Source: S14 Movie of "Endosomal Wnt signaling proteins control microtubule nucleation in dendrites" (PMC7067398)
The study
The authors image sensory neurons in the body wall of living third-instar Drosophila larvae, and test what Wnt signalling proteins and endosomes have to do with microtubule nucleation in dendrites.

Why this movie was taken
It is one of two example movies of a class I dendritic arborization neuron expressing three UAS transgenes. EB1-GFP (green) labels growing microtubule plus ends, which can appear as small moving comets. dsh-GFP (also green) labels the Wnt signalling scaffold dishevelled. Rab5-RFP (red) labels early endosomes. EB1 and dsh share the green channel, so they have to be told apart by behaviour. No injury or RNAi is mentioned for this movie. Single merged confocal view (Zeiss LSM800), one frame per second; the printed clock runs from 0 to 101 s. Scale not given. Arrows were drawn by the authors; the red arrow marks a punctum they selected.

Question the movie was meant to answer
Where in the dendrite do new EB1 comets appear, if any, and how do those places relate to the dsh and Rab5 signals?

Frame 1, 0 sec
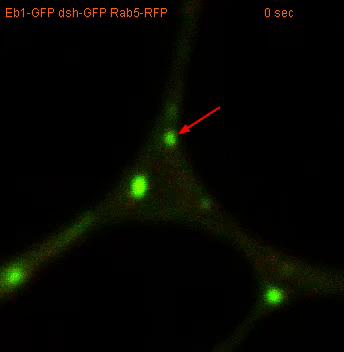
This is a branch point in the sensory neuron's dendrite, where three arms meet in a widened triangle and a thinner twig leaves one arm. Dendrites far from the cell body must maintain their own microtubules. In fly dendrites, other work shows most microtubules point their growing plus ends toward the cell body, and γ-tubulin, the nucleator, is concentrated at branch points (PMC11703082). EB1 binds only the growing tip, so a new comet leaving a fixed spot would suggest that nucleation happened there. The experiment asks whether such spots carry dishevelled, a Wnt scaffold, and Rab5 early endosomes.

At the start, the dendrite holds several compact GFP bodies: a large one in the junction, the arrowed one at the mouth of one arm, one at the base of the twig and one farther along another arm. Their roundness and brightness suggest dishevelled clusters, but EB1 shares the channel and a single frame cannot separate them. Fainter spots and a streak along one arm could be EB1 on growing ends, which only movement will show. All four bodies also stand out in the Rab5 channel, but GFP this bright could leak into it. A broader Rab5-rich patch lies in the far arm between the far-arm body and the junction, and could be an endosome. No nucleation event can be claimed yet.

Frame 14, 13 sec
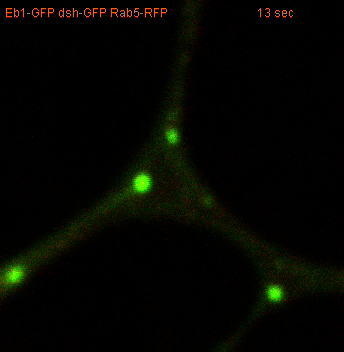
A probable EB1-bearing microtubule end is growing through one arm toward the junction. The front of the streak noted earlier advances steadily and reaches the large fixed body by about 11 s. It is longer than a typical comet, so EB1 may also coat some of the lattice behind the tip, or a bundle may be shifting into focus. The direction matters: this end arrives at the body, so that body did not nucleate it. A second, much fainter end probably grows the other way: from 9 s a small spot leaves the region just above the arrowed body and runs up its arm, away from the junction, faster than the streak. Its exact starting point is hidden by a faint spot that stays close above that body, so neither a start there nor passage from the junction can be excluded.

The compact bodies hold their places for 13 s, as anchored dishevelled clusters would and growing tips would not. The faint spot on the junction's far side also stays put, so it is unlikely to be a comet. The large body rounds up from an oval, perhaps by turning or rearranging.

The Rab5 patch in the far arm moves away from the junction during the first 10 s and merges with the far-arm body's signal, as an endosome in transit would. Whether it stops there is unclear.

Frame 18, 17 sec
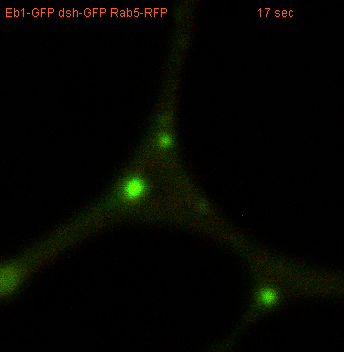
The dendrite is being carried as one piece, probably by a small movement of the larval body wall. After about 15 s the junction, its arms and the compact bodies shift together by almost the same amount and keep their spacing. This supports the bodies being held within the dendrite, as dishevelled clusters would be, though it does not identify the tether. The faint spot on the far side of the junction travels with them too, so it still does not behave like an EB1 comet.

The faint spot that left the arrowed body's region does the opposite: measured against the bodies it keeps moving up the arm, away from the junction, so it is probably an EB1-marked microtubule end. A fast vesicle remains possible.

The tissue also tilts out of focus: the body farther along one arm spreads into a dim patch and the others soften, so their dimming should not be read as dishevelled dispersing. The EB1-like streak that had reached the large body fades into the arm, but blur could hide a tip still growing. No separate Rab5 vesicle can be followed.

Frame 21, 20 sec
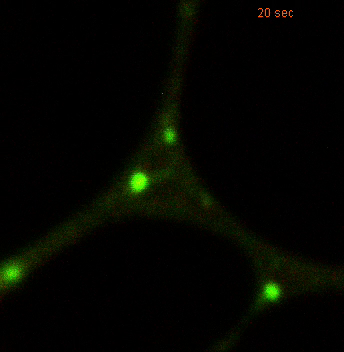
A microtubule end is probably now growing out of the large compact body into the junction. No extension is clear at 18 s, a short faint one appears on the body's inner side at 19 s, and by 20 s it is a longer streak pointing across the junction. This is a candidate for a comet leaving a body, but it is not proof of nucleation. The end that reached this body by about 11 s could have passed along it and emerged on the other side. Tissue is also returning to focus, which could reveal a microtubule already there; continued advance of the tip would argue against that. Meanwhile the faint end climbing the arrowed body's arm leaves the view at about 19 s.

The other bodies sharpen again, including the one along the far arm, so their dimming was indeed focus and dishevelled had not dispersed. The twig-base body now has a short tail of signal on its twig side, perhaps an EB1-bearing end arriving from the twig. All bodies still ride with the drifting dendrite. Each has a matching spot in the Rab5 channel, but the two signals have the same shape and roughly fixed proportion, as leakage from bright GFP would, so this does not establish an endosome.

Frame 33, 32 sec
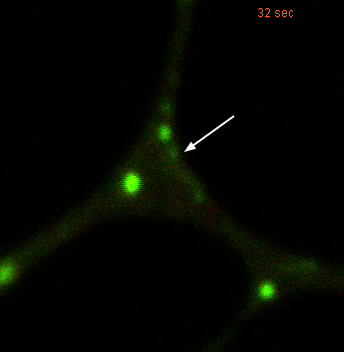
EB1-marked microtubule ends now appear to grow away from three compact bodies, though the bodies need not all be origins. The streak from the large body keeps advancing, crossing the junction by about 24 s, then bending along its far edge to the stationary faint spot by about 30 s. That progress supports growth over refocusing, though the end that arrived earlier may simply have passed through.

At the twig base, a bulge appears on the arm side of the body at 23 s, lengthens into the adjoining arm and separates by 30–32 s. The tail on the body's twig side came first and was strongest at 20–22 s, then declines as the comet leaves opposite it. This microtubule therefore probably came up the twig and passed the body.

The body at the arm's mouth releases the best candidate: a small bulge at 30 s, marked by the authors' white arrow, is a separate spot on the junction side by 31 s. Another faint spot sits just up the arm, so origin here needs further tracking. The bodies persist as comets leave, as dishevelled scaffolds would. Their spots in the Rab5 channel could be leaked GFP, so endosomes cannot be placed there.

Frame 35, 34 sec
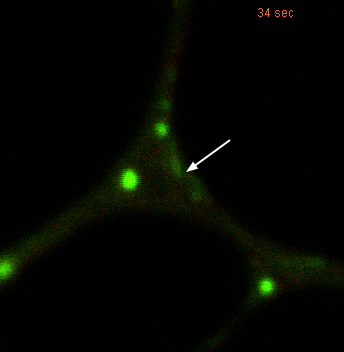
The spot released by the body at the arm's mouth now behaves like an EB1 comet on a growing microtubule. Between 32 and 34 s it lengthens into a streak along the junction's outer edge, and its leading end roughly doubles its distance from the body. The dendrite drifts slightly the other way, so tissue motion cannot explain this advance.

The faint spot just up the arm stays near its place beside the body, so it is unlikely to be the same tip passing through. That strengthens the case for a start at or very near the body, probably new nucleation, although regrowth of an existing microtubule paused there would look the same. The body remains as a compact, probably dishevelled-rich cluster while the comet leaves.

The twig-base comet also moves farther along its arm, more slowly. Rab5 still shows no clear endosome; one tiny speck beside the arm-mouth body appears only at 34 s and could be noise.

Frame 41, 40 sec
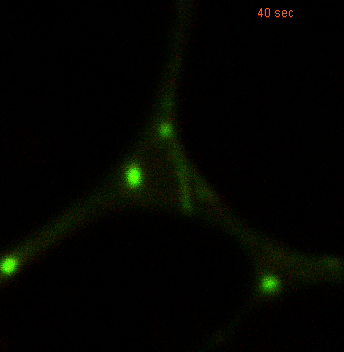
The microtubule that started at or beside the arm-mouth body keeps growing, now straight across the junction. Its EB1-marked tip advances every second from 34 to about 38 s, far more than the drift of the bodies, and reaches the edge between the two other arms. There it gains little or nothing by 40 s, so it has probably met the cell cortex; it could next turn into an arm, pause or shrink.

The streak lengthens while its rear still points back almost to the body, so EB1 probably coats the lattice as well as the tip. This trail strengthens the case for an origin near the body, though regrowth of an older microtubule remains possible. The tip leaves the outer edge I described and passes inside the stationary faint spot.

The arm-mouth body persists but looks dimmer, perhaps from focus. The large body briefly bulges at 36 s but releases no comet. The comet from the twig base keeps a steady pace and reaches the limit of the view along its arm by about 40 s, so where it stops is unknown. No separate Rab5 vesicle stands out.

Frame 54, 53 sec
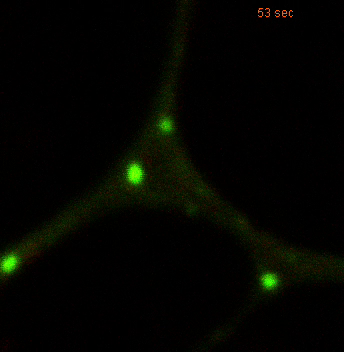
The microtubule that crossed the junction has stopped growing. Its EB1 streak stays at the edge without turning into an arm, fades along its length by 44–46 s and is almost gone by 49 s. The bodies are bright again by 46 s, so focus alone cannot explain the loss. EB1 leaves ends that stop growing, so the microtubule may have paused or shrunk; EB1 cannot show which. A faint spot reappears at the stopping point at 53 s, too briefly to call regrowth.

A second end grows from the junction's outer edge into the arm toward the twig, lengthening past the stationary faint spot at 40–46 s, then slowing and fading. It is probably the earlier comet from the large body, because its path continues that one through the spot with little gap. A separate microtubule starting at the spot is less likely.

A faint fleck in the arm-mouth body's arm creeps away from the junction, several times slower than the comets, so it is more likely a carried particle than a growing end. The arm-mouth body regains brightness, so its dimming was largely focus. No body clearly releases a new comet. From about 51 s a Rab5-rich patch sits in the far arm just on the junction side of the far-arm body, probably an endosome.

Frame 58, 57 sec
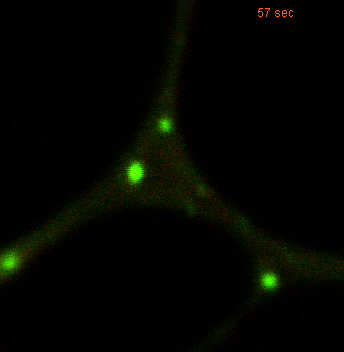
The dendrite is in a lull: no microtubule end clearly starts or advances over these four seconds, and none leaves a compact body. The faint spot that reappeared where the junction-crossing microtubule stopped is still there at 57 s but has not moved. It therefore persists longer than I could say before, yet it still does not show regrowth. It could be a little EB1 on a paused end, or a small dishevelled cluster.

The older stationary spot on the outer edge becomes clearer from about 55 s without moving or sending out a streak, so this may be only focus. The faint mark in the arm toward the twig barely shifts, suggesting that the second end has slowed or stopped.

The compact bodies stay anchored, as dishevelled scaffolds would, so any release of comets from them is intermittent. The far-arm body softens at 57 s, probably from focus. The Rab5-rich patch remains on the junction side of that body, next to it but separate, so this probable endosome is parked for now.

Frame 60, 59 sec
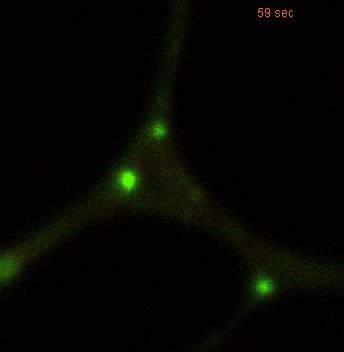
The lull in microtubule growth continues. The dendrite is again carried sideways as one piece, probably by a small body-wall movement like those around 15 s and 31–33 s. Between 57 and 59 s the compact bodies shift together and nearly keep their spacing, and none puts out a streak. Their anchoring through another such movement again fits dishevelled scaffolds held within the dendrite.

The faint spot on the junction's outer edge travels with the bodies, so it makes no progress of its own. The one where the junction-crossing microtubule stopped also moves with the tissue and is barely visible by 59 s. A paused end losing its last EB1 could do that, but the far-arm body spreads into a dim patch and the arm-mouth and twig-base bodies soften too, so loss of focus is enough to explain it. The same blur could hide a weak new comet, so this brief absence says little about nucleation. The Rab5-rich patch beside the far-arm body stays in place relative to it.

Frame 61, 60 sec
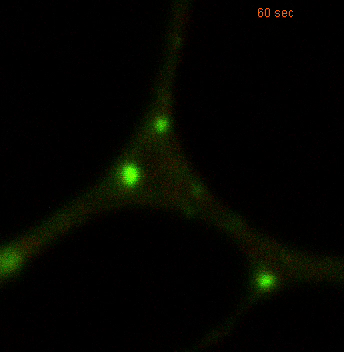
The microtubules still show no clear growth. The body wall is still moving the dendrite, now roughly along the axis of the arrowed body's arm. All four compact bodies shift by nearly the same amount within this second and keep their spacing, so this is tissue motion rather than transport inside the dendrite, and the bodies stay anchored as dishevelled clusters would.

The faint spot where the junction-crossing microtubule stopped is slightly clearer again, which favours focus over loss of its last EB1 as the reason it nearly vanished at 59 s. It and the outer-edge spot move along with the tissue, and their small differences from the bodies are too uncertain to count as growth. The faint fleck in the arrowed body's arm, which had crept away from the junction, has now stopped and only rides with the tissue. A structure that drifts slowly and then stays is more likely a small cluster or vesicle than an EB1 tip. No body releases a comet. The Rab5-rich patch still lies beside the far-arm body.

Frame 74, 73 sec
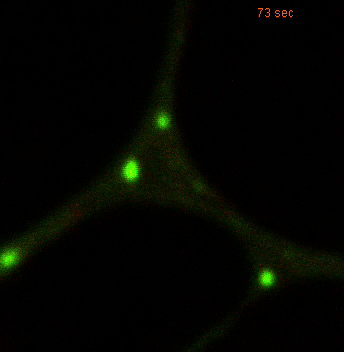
The dendrite remains in its lull: no microtubule end clearly grows and no compact body releases a comet over these 13 s. The small spot where the junction-crossing microtubule stopped fades after 62 s and stays absent at 73 s, although the bodies and the outer-edge spot are then sharp. Loss of the last EB1 from a paused or shrinking end is therefore the likelier reading now, whereas the outer-edge spot endures like a fixed structure. The fleck in the arrowed body's arm keeps its place.

The far-arm body blurs again, then sharpens by 69 s, so its dishevelled-like cluster survived. The large body alternates between round and oval without sending out a streak.

The Rab5-rich patch that had rested beside the far-arm body sets off at about 71 s and lies about midway along that arm by 73 s, heading toward the junction. Its position steps forward each second, faster than any EB1 comet here, so it is probably a single endosome pulled by a motor along microtubules, though no motor is labelled. It waited beside a probable dishevelled cluster and then left without one, so the stay was not a lasting attachment.

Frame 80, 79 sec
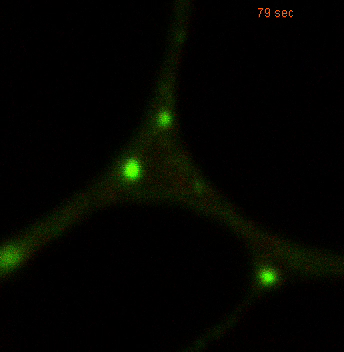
The Rab5-labelled endosome continues along the far arm toward the junction and slows. It lies clearly closer to the large body at 74 s, advances only a little by 77 s, then becomes too faint to place, while the compact bodies hardly move. The deceleration as it nears the widened junction suggests that its transport is pausing, but an arrival at the large body is not seen. A passing endosome would not amount to stable association with dishevelled.

No body clearly releases an EB1 comet, so the lull in visible microtubule growth continues. The outer-edge spot remains fixed, and the faint fleck high in the arrowed body's arm stays in place. The far-arm body spreads at 79 s, most likely through another loss of focus.

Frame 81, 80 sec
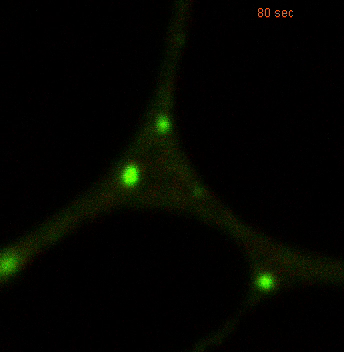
The microtubules show no clear new growth in this second; the larval body wall is again moving the dendrite. All four compact bodies are carried in nearly the same direction, roughly along the arrowed body's arm and away from its outer part, and almost keep their spacing. They have held their places through several such movements, as dishevelled scaffolds fixed inside the dendrite would.

The outer-edge spot travels with them, so it still behaves as an anchored structure and not as an EB1 tip. The faint fleck high in the arrowed body's arm shows no lasting advance against the bodies, so nothing here indicates growth. No body sends out a streak, so the lull continues. The endosome followed earlier cannot be located in this blurred second.

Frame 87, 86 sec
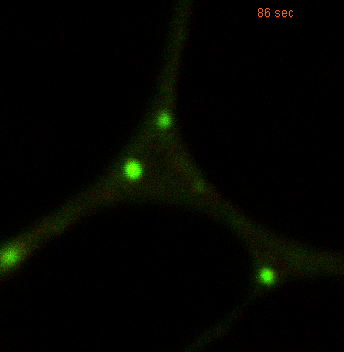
No microtubule end clearly starts or advances in these six seconds, so the lull that began around 53 s has now lasted about half a minute. Ends emerged near the bodies only in the first third of the movie, from about 9 to 32 s, while the bodies themselves have persisted throughout. If they are dishevelled scaffolds that help nucleation, their presence alone is therefore not enough to keep producing visible comets; something else, perhaps the activity of the nucleation machinery, probably limits when one starts. Weak comets could still be missed against the diffuse GFP.

The dendrite swings back along the arrowed body's arm, mostly by 82 s, reversing the push of 79–80 s, and then settles. The bodies and outer-edge spot move almost together, so they remain anchored. The large body becomes rounder without releasing a streak, as it has before. A faint Rab5 patch is visible again at 83–85 s at the mouth of the far arm, just beyond where the endosome was last seen. It is probably the same endosome, now halted short of the large body.

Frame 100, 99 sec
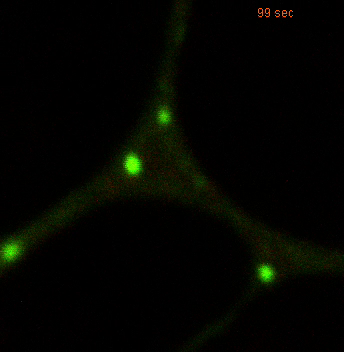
The microtubules remain in their lull, now about 45 s long: no body sends out a streak and no EB1 tip clearly advances. The body at the arm's mouth therefore shows one convincing release in the movie, around 30–32 s, while its dishevelled-like cluster persists. That fits a scaffold where nucleation can occur but starts only occasionally, though weak comets could be missed.

The body wall nudges the dendrite at 87 s, then to one side by 95 s and back by 97 s, blurring the far-arm body before it sharpens again. From 86 to 99 s the four bodies end up displaced by similar small amounts, so nothing indicates transport of a body inside the dendrite.

A fleck high in the arm-mouth body's arm is visible but shows no traceable advance. The faint Rab5 patch at the mouth of the far arm reappears in most seconds from about 87 s, at a constant distance from the large body. It behaves as a halted endosome near that body but not on it, so stable endosome association with the bodies remains unshown.

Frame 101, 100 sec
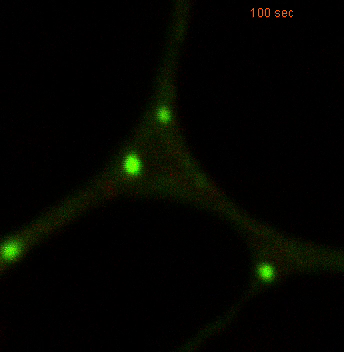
The microtubules show no visible change in this second. No compact body puts out a streak and no EB1 tip advances, so the lull continues almost to the end of the movie. All four bodies stay within the small shared drift of the dendrite, as anchored dishevelled clusters would. The outer-edge spot is fainter but in place. The fleck high in the arm-mouth body's arm also weakens without advancing, so its greater clarity at 99 s was probably fluctuation or focus, not a growing end.

The Rab5 patch still lies in the far arm just outside the junction, near the large body but clearly separate from it, at both 99 and 100 s. It is probably the early endosome that travelled up this arm and has lingered there, though its signal is weak. It does not show endosomes at the bodies, and because GFP this bright can leak into the Rab5 channel, the spots there neither prove nor exclude one.

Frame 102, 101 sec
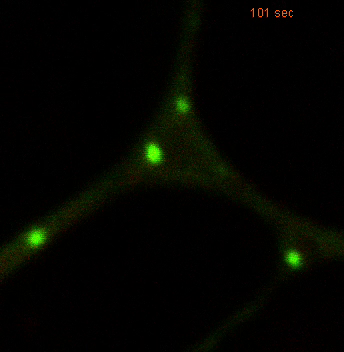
The movie ends with the body wall carrying the whole dendrite sideways, and no microtubule end clearly starts or advances. All four compact bodies and the outer-edge spot move in one direction with the arms around them, so they remain anchored inside the dendrite. The far-arm and twig-base bodies shift somewhat more than the arm-mouth body, probably because the tissue was moving while the confocal scanned; this is not evidence of transport.

The weak Rab5 haze beside the large body still seems to travel with the dendrite, as a lingering early endosome would, but it lies next to the body, not clearly on it.

Overall, the arm-mouth body gives the best case for a microtubule starting at or near a fixed, probably dishevelled-rich site. The large body is a weaker candidate, and the twig-base comet more likely passed through from the twig. The movie supports nucleation near such a cluster, but regrowth of paused microtubules and the role of Rab5 endosomes remain unresolved.

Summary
Dendrites far from the cell body need local microtubule production; in fly dendrites, other work places the nucleator γ-tubulin at branch points (PMC11703082). Here a branch point holds four compact GFP bodies that keep their places within the dendrite for 101 s, through repeated body-wall movements, as anchored dishevelled clusters would. EB1-marked ends grow around them. One reaches the large junction body by about 11 s, and a streak leaves its other side from 19 s, crosses the junction and probably continues into the arm toward the twig until about 47 s. A faint spot, probably another end, runs up the arm-mouth body's arm at 9–19 s. At the twig base, signal on the twig side peaks at 20–22 s and a comet leaves the opposite side from 23 s, moving out of view by about 40 s. The arm-mouth body buds a spot at 30 s that becomes a comet, crosses the junction by 38–39 s, stalls at its far edge and loses EB1 by about 49 s. From 53 s no clear growth is seen, although the bodies persist. A Rab5 endosome probably rests beside the far-arm body at 51–70 s, moves quickly toward the junction at 71–77 s, and lingers short of the large body to the end.

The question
The movie answers this partly. The best new comet starts at or beside the arm-mouth body, which the authors arrowed: it buds at 30 s, separates by 31 s and grows until 38–39 s, with its trail pointing back to the body. The streak from the large body is a weaker candidate, because an end had arrived there earlier. The twig-base comet more likely passed through. The end climbing the arm at 9 s starts near the arm-mouth body, but its origin is unresolved. The bodies' compactness and persistence suggest dishevelled, though the shared GFP channel prevents proof, and regrowth of a paused microtubule could look like nucleation.

The Rab5 relationship stays unresolved. Every body has a matching spot in the Rab5 channel, but EB1 streaks raise that channel in similar proportion, so leaked GFP may explain much or all of it. In the companion movie the authors' red arrows mark puncta they read as carrying both dsh and Rab5; here the images alone cannot confirm that. The one Rab5 vesicle that can be followed moves independently and rests beside bodies, not clearly on them. Other work finds that only some Wnt-protein puncta overlap Rab5, and that some may form through overexpression (PMC11703082).

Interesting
1. Ends emerge near the bodies between about 9 and 32 s, then none is clear from 53 s, although the bodies persist. Nucleation may be switched on intermittently at standing scaffolds. Confidence is low to moderate, given so few events and possible missed weak comets. Longer recordings with EB1 and dishevelled in separate colours, plus labelled γ-tubulin, would test this.

2. The junction-crossing microtubule stops at the far edge without entering an arm, whereas the twig-base comet turns into an arm and grows out of view. Ends that miss an arm may stall at the cortex, so geometry could limit which microtubules persist. The stop is clear; its cause is a guess. Labelling tubulin and comparing the fates of ends that do and do not enter arms would test it.

3. An end reaches the large body by 11 s and another emerges opposite at 19 s; at the twig base, signal precedes the comet on the other side by a few seconds. Microtubules may run along or through these clusters, which could pause or rescue them as well as nucleate them. Confidence is low. Photoconverting tubulin in an arriving microtubule would show whether the emerging one is its continuation.

4. The Rab5 endosome stops beside one body, travels at roughly three times the pace of the fastest comet, then stops near another. Endosomes may be delivered to branch points along the same microtubules that start there. Confidence is low, from one weakly labelled vesicle. Two-colour imaging with a brighter Rab5 label and dishevelled in a well-separated channel would test whether such stops precede new comets.

